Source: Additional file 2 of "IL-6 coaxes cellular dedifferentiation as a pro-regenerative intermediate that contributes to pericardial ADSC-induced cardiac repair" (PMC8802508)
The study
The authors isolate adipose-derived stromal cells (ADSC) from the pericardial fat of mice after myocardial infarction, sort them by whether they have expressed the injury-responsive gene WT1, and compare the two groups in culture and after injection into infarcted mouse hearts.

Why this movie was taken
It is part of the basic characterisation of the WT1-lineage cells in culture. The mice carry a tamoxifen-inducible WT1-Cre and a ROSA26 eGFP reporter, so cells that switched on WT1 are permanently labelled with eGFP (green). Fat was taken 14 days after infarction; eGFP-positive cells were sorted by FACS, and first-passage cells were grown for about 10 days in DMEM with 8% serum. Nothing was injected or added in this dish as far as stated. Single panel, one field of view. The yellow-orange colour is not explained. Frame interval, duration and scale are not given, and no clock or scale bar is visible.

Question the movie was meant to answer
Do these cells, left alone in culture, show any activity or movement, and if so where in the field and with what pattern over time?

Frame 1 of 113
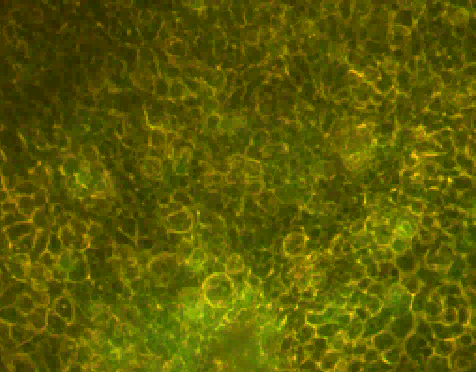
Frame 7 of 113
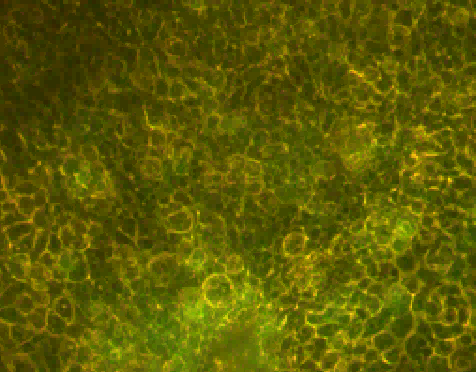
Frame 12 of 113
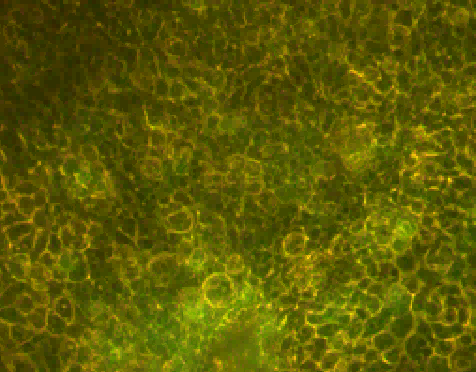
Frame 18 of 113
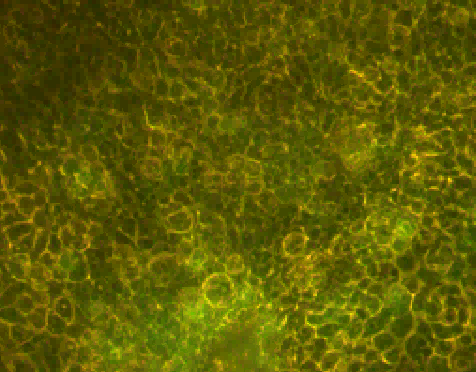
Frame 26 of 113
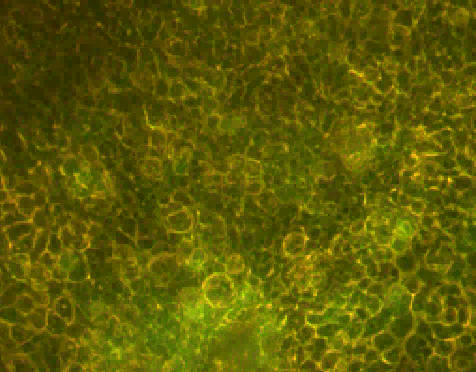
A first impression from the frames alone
Spontaneous, repeated out-and-back pulling in one island of unstimulated WT1-lineage fat stromal cells. Seen: the frame-by-frame notes record eight reversible displacements of the ring toward the haze (about frames 2, 7, 15, 21, 28, 36, 44, 52) while distant borders stay fixed; the sparse contact sheets show only that the structures persist. Inference: these are pacemaker-like contractions. Known: mouse adipose stromal cultures can produce beating cardiomyocyte-like cells without inducers. The background mentions no inducer, and the cells were sorted and passaged, so self-starting beats are notable. Motion alone does not separate cardiac from smooth-muscle-like cells.

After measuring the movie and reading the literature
One patch of fat-derived cells beats eight times
In one dish of cells grown from the fat around injured mouse hearts, a small patch pulls inward eight times in a regular rhythm and then falls quiet while distant cells stay still; the authors already report this spontaneous beating, but in the passages read they do not mention that it stops.

Two things cannot be tested here: what kind of cell is pulling, and how fast. There is no staining, calcium signal, drug block or frame interval for this patch, and no second movie.

What is seen is solid. Beside the bright ring, eight of eight listed pulls are present, at frames 2, 7, 15, 21, 28, 36, 44 and 51. Each is half to nearly one pixel, and each is larger than the motion of any of 3,094 distant (overlapping) patches; both colour channels show the same eight. They come about 7.3 frames apart (shuffle p = 0.0004). The ring itself moves about 0.4 pixel. Tissue on several sides moves toward a point in the eGFP-rich haze while the field median is 0.011 pixel, which vibration or flow would not do. The file is heavily compressed and has 21 duplicated frames, so timing and shape are coarse: the first beat begins on the first coded frame and the third rises in two steps.

The likeliest explanation is active contraction of one small island, with the ring dragged along. That the cells are cardiomyocyte-like is inferred from other dishes: raised cardiac factors with a minority of troponin-T-positive cells, raised Tnnt2, and striated contracting cells in the rat version. Smooth-muscle-like or skeletal-type cells, or carried-over muscle, remain possible.

It is not new. The legend of this file is 'Spontaneous beating activity in ADSCgfp+ cells', from five experiments, and the text repeats it. No figure opened plots it. The nearest independent paper opened reports beating clusters from uninduced mouse fat cells, but only in primary culture; beating after sorting and passage is the authors' own claim.

What I did not find reported is the time course. The centre gives eight pulses in frames 1-54 and none in 55-113. A lower-right flank gives seven pulses, two of them after the centre stops. Both late pulses appear in 31 of 88 flank patches and in none of the far ones. But 57 of 88 flank patches lack one or both, a second chosen point missed the first late pulse, and the flank led rather than lagged in one of five shared beats. Stray shifts of similar size occur elsewhere. So the flank is a lead from two events. The late stillness could be a natural pause, arrest by light, or, after frame 70, a held image. Pauses are ordinary in cardiomyocyte cultures. The time-stamped uncompressed recording, with calcium imaging of both zones, would settle it.

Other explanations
1. Vibration, drift or flow: predicts shared motion; 0 of 3,094 far patches matched any of the 8 steps and the arrows converge. Under 0.02. 2. Video coding: heavy compression, 21 duplicates and a refresh-like step at 101. Same 8 beats in both channels and a period unlike the duplicate cycle argue against; channels share one codec, so this is not fully independent. Under 0.03 for the beats. 3. Smooth-muscle-like or myofibroblast contraction: usually slower (established knowledge), speed unknown here. 0.13. 4. Skeletal-type twitching: not excluded; Myog seems labelled on the volcano plot, hard to read. 0.12. 5. Carried-over heart or vein muscle: concerns origin, not motion; about 98% purity and passage weigh against, a few cells cannot be excluded. 0.15. 6. Frozen or spliced clip as the cause of the stop: late flank pulses argue the footage is live to about frame 70; after that it cannot be excluded. Natural pause and light-induced arrest are both untested.

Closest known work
Nearest: PMC8802508, the source (opened at passages): same movie, same claim; left over are only the beat count, the stop and the flank. PMC6090634 (opened at passages; same group, rat): WT1-positive pericardial fat cells contracted spontaneously about 12 days after induction, WT1-negative did not; differs in species and in using induction medium on gelatin. PMC7810870 (opened at passages): adult mouse inguinal fat cells form synchronised beating clusters without induction from about day 12-14; differs in depot, and it says only in primary culture, whereas here cells were sorted and passaged. PMC5290532 (opened at passages): rat fat SVF beating on cross-linked gelatin. PMC9541716 (opened at passages): cultured mouse cardiomyocytes show irregular intervals and long pauses. PMC4452796 (opened at passages): changing regional activation sites in rat monolayers. PMC4270751: abstract in search only. PMC2791054 and PMC2048991 could not be opened.

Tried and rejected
Temporal SD map: dominated by compression blocks. Two scripts failed on an unsupported option, replaced by gradient tracking. Displacement map in a check did not return, redone in a check. Half-rise time for the beat at frame 7 (1.6) is a script error from an earlier dip and is not used. Shape projection was built from beats at 36-52, so only frames 2, 7 and 28 (0.90, 1.07, 1.02) are independent support. Step of 4.85 at frame 101 rejected as biology. Ring creeping past its rest position after frame 54 not claimed as tissue lengthening, because other patches drift too. Early flank silence as block skipping: 4-20% of flank pixels still changed at most non-duplicate transitions, rising to 33% at frame 18, so not a complete freeze but not cleared. Wave speed not computed. Light-induced arrest: no useful paper found.

